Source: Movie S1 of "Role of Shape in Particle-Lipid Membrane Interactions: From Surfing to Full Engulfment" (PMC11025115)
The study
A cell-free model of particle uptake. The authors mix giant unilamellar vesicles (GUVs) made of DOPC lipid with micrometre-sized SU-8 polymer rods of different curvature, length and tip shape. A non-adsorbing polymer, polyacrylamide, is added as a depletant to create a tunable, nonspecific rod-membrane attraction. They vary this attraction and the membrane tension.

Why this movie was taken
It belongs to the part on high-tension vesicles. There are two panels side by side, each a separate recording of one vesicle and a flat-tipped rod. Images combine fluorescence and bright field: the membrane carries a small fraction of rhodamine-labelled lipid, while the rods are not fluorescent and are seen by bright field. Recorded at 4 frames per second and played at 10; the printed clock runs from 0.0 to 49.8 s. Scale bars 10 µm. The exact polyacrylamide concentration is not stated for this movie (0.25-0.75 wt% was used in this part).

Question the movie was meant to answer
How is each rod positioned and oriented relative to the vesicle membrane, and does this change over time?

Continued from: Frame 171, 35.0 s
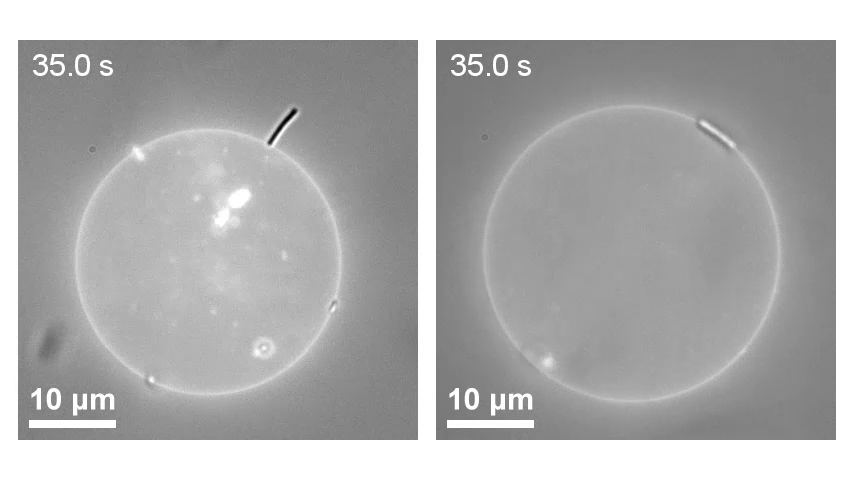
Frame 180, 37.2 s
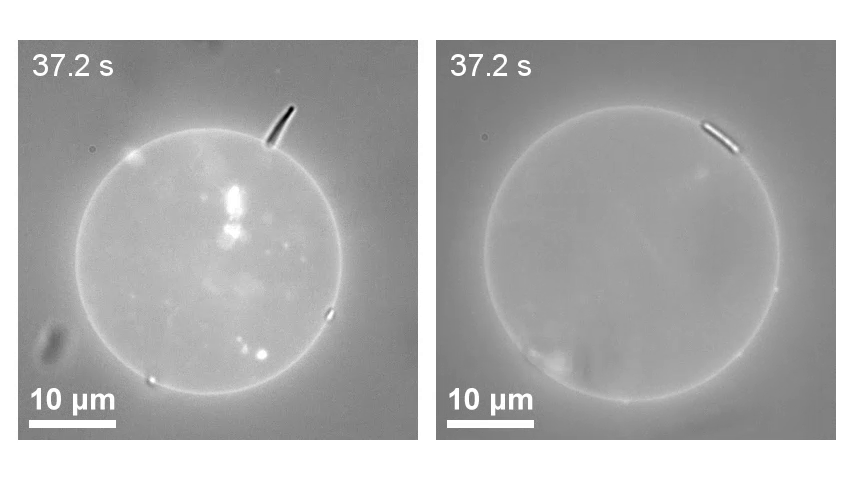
The end-attached rod rights itself partly but stays tilted. It keeps its arc and leans about 13° at 36.5 s, then drops to roughly 7° within a quarter of a second as the foot slips about 0.2 µm, and its arc becomes shallower without disappearing. The quick change, with the foot moving most and the outer end least, fits another rocking step of a sliding flat tip. The shaft's base also blurs while its outer part stays dark, so some tilt in depth probably contributes.

The side-on rod slides about half a micrometre along the bilayer, staying tangential, full-length and close to the contour, so flank adhesion still allows lateral motion. The nearby lipid body blurs, sharpens at about 36.8 s and blurs again while this rod stays sharp. The vesicle's outline shrinks by about 0.1 µm just before 37 s, so the focal plane moves again, and the body's blur says nothing about the rod.

On the other vesicle, the lower-flank body moves about 1 µm away from the rod, reversing its earlier direction, as expected for diffusion. Neither membrane dents.

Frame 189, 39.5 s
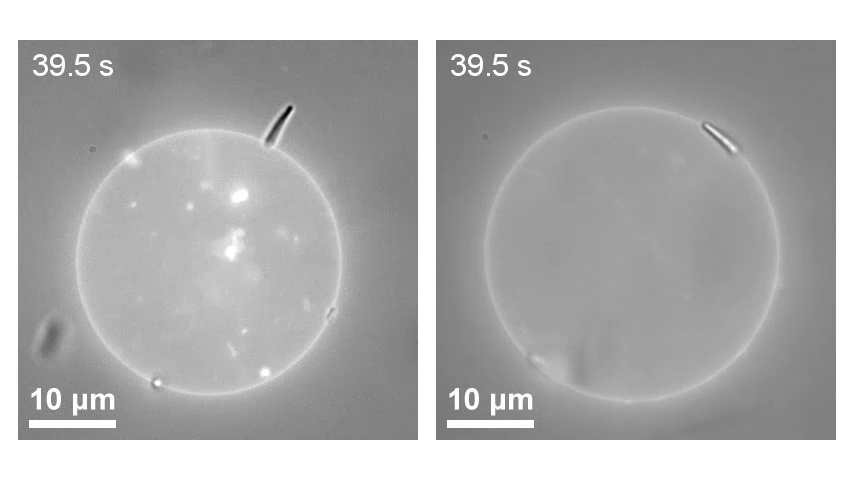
The end-attached rod keeps its hold and its pose. Its foot stays put to within about 0.2 µm overall, and its shaft leans about 5-7° from the local membrane normal with the gentle arc present almost throughout, apart from a brief straightening near 38.5 s. That flicker is too short to establish a spin. With the arc and lean otherwise steady, the rod shows little net turning about its axis here, and its tip contact is unchanged.

The side-on rod remains a uniform, tangential bar until 39.0 s, then becomes a wedge, narrow and dark at one end and brighter at the other. It repeats the change seen near 11 s at an unchanged site, so it is probably starting another modest yaw or tilt in depth while still bound; partial lifting of one end remains possible.

Inside the first vesicle, the two bright lobes of the lipid clump move from about 3.6 to 6 µm apart, and the bridge between them fades. They may have separated, or may be turning with a tether out of focus. Neither vesicle dents.

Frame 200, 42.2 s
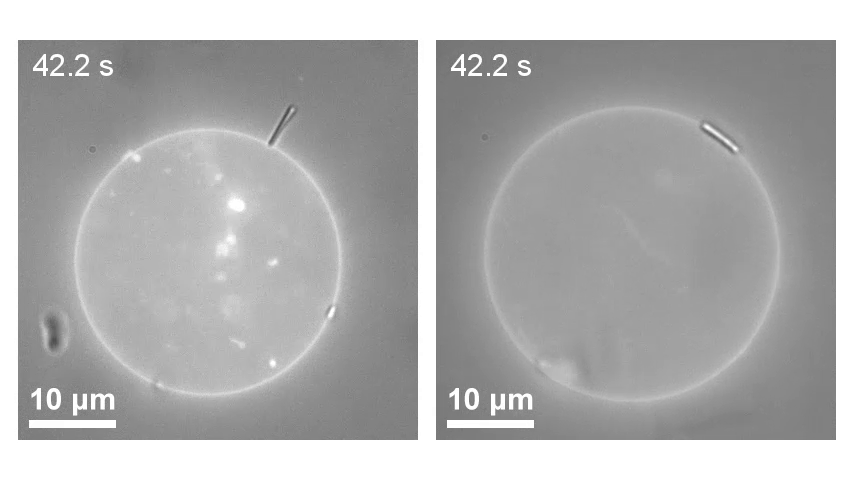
Both rods keep their adhesive poses, and the side-on rod undoes its recent turn. Its wedge shape at 39.5 s evens out by about 41 s into a uniform, full-length 5 µm bar, tangential to the bilayer, while the lipid body near the opposite membrane stays blurred. A small reversible yaw or tilt therefore fits better than progressive detachment. The rod remains centred on the contour, so shallow wrapping stays possible but unresolved.

The end-attached rod stays close to the local normal, its foot shifting only about 0.2 µm. Its shaft changes abruptly from dark to pale-cored between 40.5 and 41.0 s, but the unbound particle and several membrane-associated bodies change focus then too, so this is not evidence of tilt or spin. The unbound particle, now sharper, looks bent like a bean, which supports curved rods being present in this sample.

A faint thread appears inside the side-on rod's vesicle, probably a membrane tube drifting into focus; it does not reach the rod. Neither vesicle dents.

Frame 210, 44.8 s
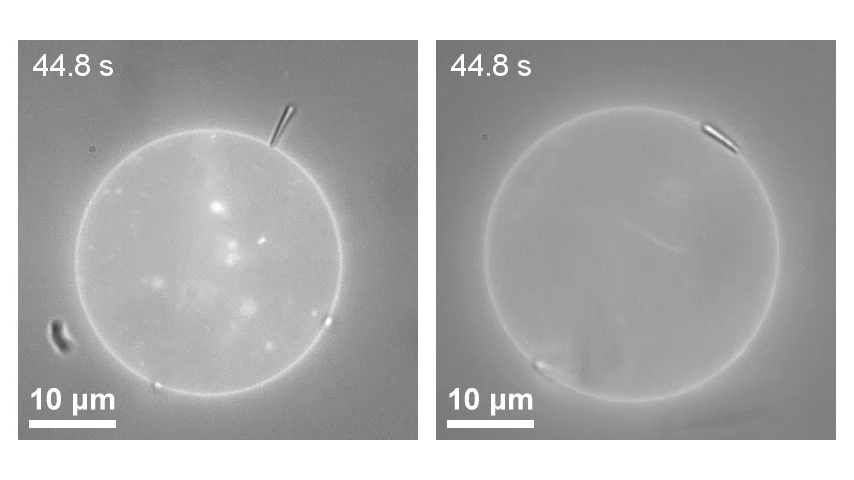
The side-on rod probably yaws or tilts again without leaving its site. It is a uniform tangential bar until about 44.0 s, then tapers into a wedge by 44.8 s, the third such change. Its apparent length and place on the contour hardly alter, so most of its flank probably stays attached, though one end may lift slightly. A lipid body near the opposite membrane sharpens at the same time, so a focus change could contribute.

The end-attached rod remains near the local normal, its foot shifting about 0.2 µm. The unbound particle moves nearly 1 µm, rotates and shows its bend clearly, supporting both curved rods and restraint by the flat-tip contact.

In that vesicle, the two bright lipid lobes turn around each other by roughly 35° while staying about 5 µm apart, favouring a faint tether over separation. In the other, the thread flexes and changes length in view, as a thermally fluctuating membrane tube would. Neither vesicle dents.

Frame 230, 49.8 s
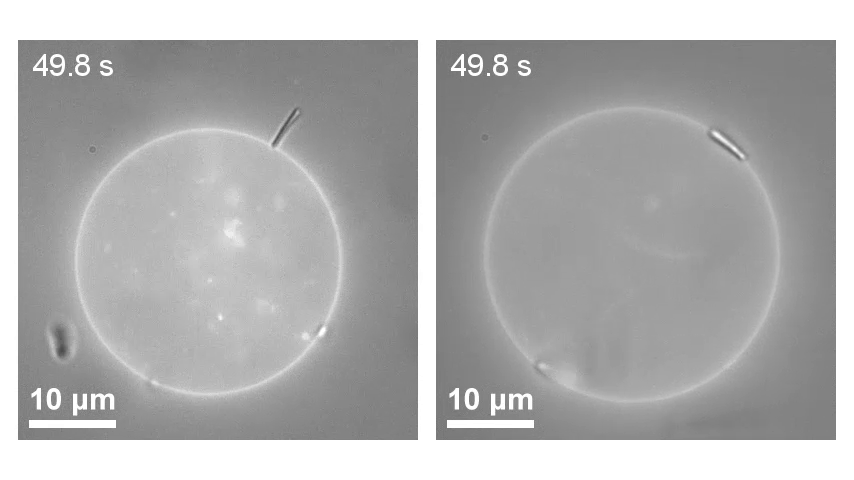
The side-on rod glides about 1.2 µm along the bilayer, its clearest slide of the recording, and turns with the contour so that it stays tangential. Its wedge shape comes and goes before evening out by 48 s, so any yaw or tilt is small. Flank adhesion therefore holds the rod to the fluid membrane without pinning it in place.

The end-attached rod rocks again: it leans about 15° by 47.2 s, showing its arc, then returns to within roughly 5° of the local normal. Its foot moves back about half a micrometre and then recovers. Rocking and spin probably both contribute, and the flat tip keeps its hold. The unbound curved rod meanwhile turns until its bend faces the other way, then blurs.

The two lipid lobes draw from over 5 to under 4 µm apart, consistent with a flexible tether.

Over 50 s neither rod switches pose and neither vesicle visibly engulfs its rod. Both poses are thus at least long-lived, probably because tension makes deep wrapping costly, and tipping over means giving up tip contact. Which pose has lower energy, and whether the side-on rod is shallowly wrapped, remain open.

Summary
Polyacrylamide depletion presses rigid rods onto fluid DOPC membranes without receptors. Adhesion favours contact area, while bending and, for deep wrapping, tension oppose wrapping. One rod stayed end-attached to its vesicle for the whole recording, probably by its flat tip. The tip slid freely: about 2 µm by 7 s, to roughly 2.5 µm by 20 s, then back to about 1 µm from its start by 30 s. The rod swung up to about 15° to either side of the local normal, pivoting nearer its middle than its foot. Its gentle arc faded and, between about 21 and 27 s, reappeared bowed the other way, as expected of a curved rod spinning about its long axis. It never fell onto its side.

The other rod began side-on, turned into a wedge by 11 s and was strongly foreshortened from about 18 to 31 s. It was full-length and tangential again by 33 s, so it probably yawed in depth while bound; its abrupt contrast changes near 9-10 and 35 s were refocusing. It also migrated about 5 µm along the membrane. Both vesicles stayed round without visible engulfment, so both poses last at least tens of seconds, probably because tipping costs tip contact and taut membrane resists deep wrapping.

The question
One rod is held at its tip, outside the vesicle and roughly perpendicular to the membrane (0.0, 11.0, 26.0, 35.0 and 49.8 s). The other lies tangentially, side-on (clearest at 0.0, 35.0 and 49.8 s). Neither is seen to change attachment mode. Position and angle do fluctuate: the tip-on rod slides, rocks and probably spins, and the side-on rod slides and turns in depth.

The authors label these the tip-wrapped and side-wrapped forms of partial wrapping. Their companion movies fit this: two round-tipped rods tip over to the side within about 28 s, a flat-tipped magnetic rod holds either pose with the field off, and a rod that has tipped also shows briefly as a compact spot on the membrane. Other work expects rods to be trapped in metastable states set partly by how rounded the tip is (PMC10214445).

The movie answers clearly for overall pose and persistence, but only partly for contact. Around 26.0 s the side-on rod is a compact spot, so its flank contact cannot be confirmed. The depth of wrapping is unresolved, and one vesicle per pose cannot rank their stability.

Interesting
1. The end-attached rod does not pivot on its foot. Over a quarter of a second the foot moves as much as the free end or more, often against it, while the middle or outer shaft moves least. The tip may slide on fluid membrane almost without friction, so that the rod rocks as if nearly free. Confidence is high for the motion, moderate for its cause. Test: track both ends at higher frame rate and several depletant concentrations, and compare with rods tethered at the tip.

2. The side-on rod's net 5 µm travel is largely one-way. This could be diffusion, flow or whole-vesicle rotation. Confidence is high for the displacement, low for its cause. Test: longer tracks alongside membrane-bound tracer beads in a sealed, flow-free chamber.

3. The side-on rod's axis lies about 0.4 µm outside the contour in the first 15 s, as simple contact predicts, but only about 0.1 µm from it after 35 s. Slightly deeper wrapping could explain this, but so could a position above or below the equator, or focus fringes. Confidence is high for the apparent shift, low for wrapping. Test: confocal stacks with fluorescent rods, varying tension by micropipette aspiration.

